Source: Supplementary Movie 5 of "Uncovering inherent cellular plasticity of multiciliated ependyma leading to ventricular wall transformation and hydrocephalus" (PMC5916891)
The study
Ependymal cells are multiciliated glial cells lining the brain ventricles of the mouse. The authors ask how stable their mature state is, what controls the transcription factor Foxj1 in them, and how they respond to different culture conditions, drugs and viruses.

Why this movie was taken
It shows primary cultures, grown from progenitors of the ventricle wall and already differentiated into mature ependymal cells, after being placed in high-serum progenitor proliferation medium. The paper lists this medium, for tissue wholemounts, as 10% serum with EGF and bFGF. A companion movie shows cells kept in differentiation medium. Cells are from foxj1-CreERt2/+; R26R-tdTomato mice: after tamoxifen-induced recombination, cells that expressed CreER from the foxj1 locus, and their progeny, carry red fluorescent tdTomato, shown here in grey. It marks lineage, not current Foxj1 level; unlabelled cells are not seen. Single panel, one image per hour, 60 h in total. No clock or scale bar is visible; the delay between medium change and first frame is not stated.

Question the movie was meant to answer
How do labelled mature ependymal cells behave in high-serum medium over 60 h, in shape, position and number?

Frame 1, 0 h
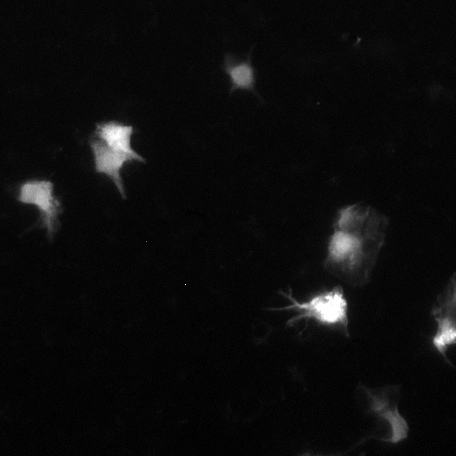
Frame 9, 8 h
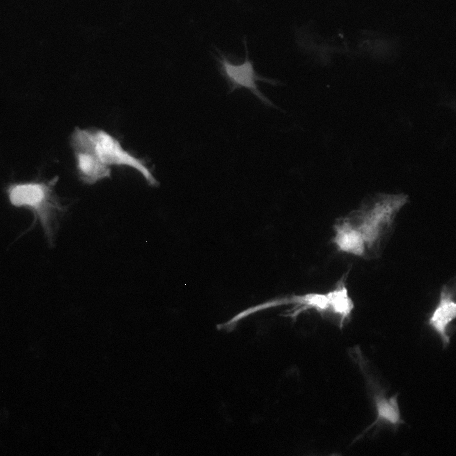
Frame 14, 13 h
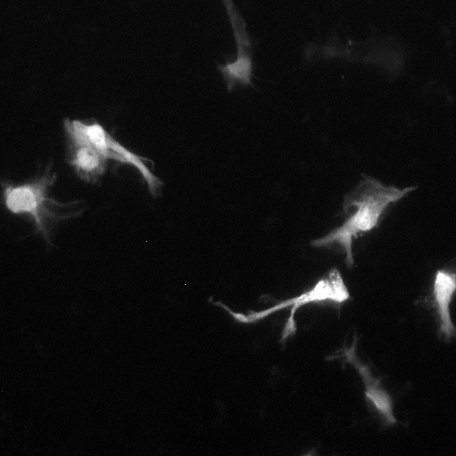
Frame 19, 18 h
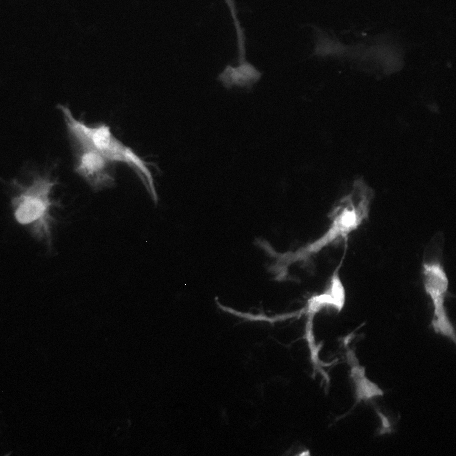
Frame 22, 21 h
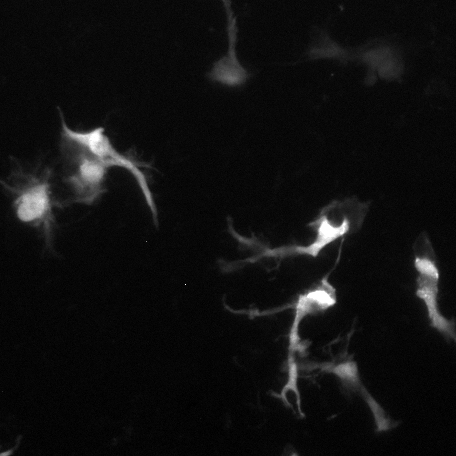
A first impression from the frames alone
The one dividing cell is also the one whose tdTomato is only just appearing, so it may be a recent Foxj1-lineage recruit rather than a mature cell re-entering the cycle. Frames: this cell is almost invisible at 0 h while the eight other labelled cells are already bright. It brightens steadily through 28 h and cleaves at 29 h, and none of the eight original cells divides. Established: tdTomato protein takes many hours to build up after recombination, and its level does not report current Foxj1. Inference: late recombination, for example in a newly Foxj1-expressing or incompletely differentiated cell, would give both slow brightening and retained ability to divide. That matters because a label counted as mature could include late differentiating cells. Alternatives are thickening, a move into focus, or general reporter upregulation in serum.

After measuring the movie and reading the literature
A nearly invisible labelled cell brightens, then divides
The one labelled ependymal-lineage cell of about nine that was clearly seen to divide started almost dark and grew several-fold brighter beforehand, but one dim cell in the low-serum control also brightened without a clear division, so whether a fresh label and division are linked remains untested.

What could not be tested comes first: nothing in this movie reports when the cell recombined, or whether it carried multicilia or Foxj1. The cause of its dim start, and any link to division, are untested.

The observation itself holds. Of about nine labelled cells, one clearly divides, and it is the dimmest at the start: 5- to 14-fold below the next dimmest cell, depending on the method. It brightens through 29 h, shows a cleft at frame 30 and two bodies at frames 31-32, which then overlap again. Its total signal rises 5- to 13-fold by method, and most of the rise remains afterwards. Other regions rise 1.1- to 1.6-fold, but some gain as much in absolute counts, and the brightest are near saturation. A field-wide jump follows the division, at frame 36. Early blur, faster brightening on rounding and an 18% drop afterwards show that focus or shape contributes.

The proposed link between a young label and division is weak. One dim cell in the low-serum control brightens about eightfold in soma peak over 19 h with no clear division, so brightening may need neither serum nor division. That cell is cut by the frame edge and blurred at first. Neither of two marked dividing cells elsewhere was comparably dim: the Movie 3 cell was among the brightest 19 h before dividing, and the Movie 6 cell was steady for 5 h before. Against my reading, the Movie 6 cell was dimmer than its one bright neighbour, and both films begin late, so neither shows brightness at the medium change. With one divider among nine, being the dimmest happens by luck about one time in nine.

The paper reports division by movie and EdU, and about 97% of untreated labelled cells as multiciliated. A related assay there used tamoxifen for 24 h and then 7 days of culture; whether Movie 5 did is not stated. Late recombination is documented in islets, and the source paper itself shows this driver labelling progenitors after P0 induction, though not from P7. I found nothing there on label brightness.

Verdict: one real dim, brightening, dividing cell; late or weak labelling is plausible; whether it was a recent recruit cannot be told. What remains new is a single-cell caution about counting every labelled cell as mature.

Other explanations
1. Late-labelled immature or recently Foxj1-expressing cell that kept the ability to divide (the first reader's view): about 15%. For: 1 of about 9 cells divides and it is the dimmest, which luck alone gives about 1 time in 9; about 3% of untreated labelled cells lack multicilia. Against: the related re-differentiation assay used 24 h 4-OH-tamoxifen, then 7 days of culture, making new recombination less expected; 0 of 2 other dividers were comparably dim. Not tested by any marker.
2. Moving into focus or thickening as the main cause: about 15%. For: early blur, acceleration on rounding and 18% drop after; in Movie 6 the soma peak also jumps from 145 to 237 at division; the dim control cell is also blurred first. Against: several-fold increase in whole-region signal that persists.
3. General reporter increase in serum or with growth: about 12%. For: all regions gain, and absolute gains overlap. Against: fold changes differ strongly; one dim cell brightens in low serum too.
4. Uptake or fusion of label: under 5%. Bright debris is adjacent, but the signal is diffuse.

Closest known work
Nearest: PMC5916891 (opened; source): same driver, label, culture and division, and labelling of progenitors after P0 induction. What is left as new is only one cell's dim start and rise before division.
PMC3314663 (opened): tamoxifen keeps recombining a reporter for days to weeks in mouse islets (46% of beta cells in grafts placed after 1 week at the high dose). Same principle of late labelling; different tissue, in vivo dosing, no time-lapse.
PMC11049274 (opened in passages): cultured brain ependymal cells, including ciliated ones, become mitotic under neuraminidase stress, and mitotic ependymal cells appear with FGF-2 and EGF. No label kinetics.
PMC7000517 (abstract only): tamoxifen-independent recombination as a confound.
PMC5789075 (abstract only): Foxj1-lineage ependymal cells do not act as stem cells after injury or stroke.

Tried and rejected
Exposure or background drift as sole cause: rejected; other regions change 1.1- to 1.6-fold and the field-wide step at frame 36 follows the division.
Sharpness as a focus test: inconclusive, dominated by debris early on.
Thresholded segmentation early on: unstable (area 8,234 at frame 2).
Fitting the rise to identify constant synthesis: not decisive. Linear R2 0.91, quadratic 0.98; constant synthesis alone would predict the straight line, so this goes mildly against it.
Counting spots in Movie 1: 76-88, no trend, insensitive to one dim cell.
Searches on dim label versus proliferation and on tdTomato onset: nothing directly on point.

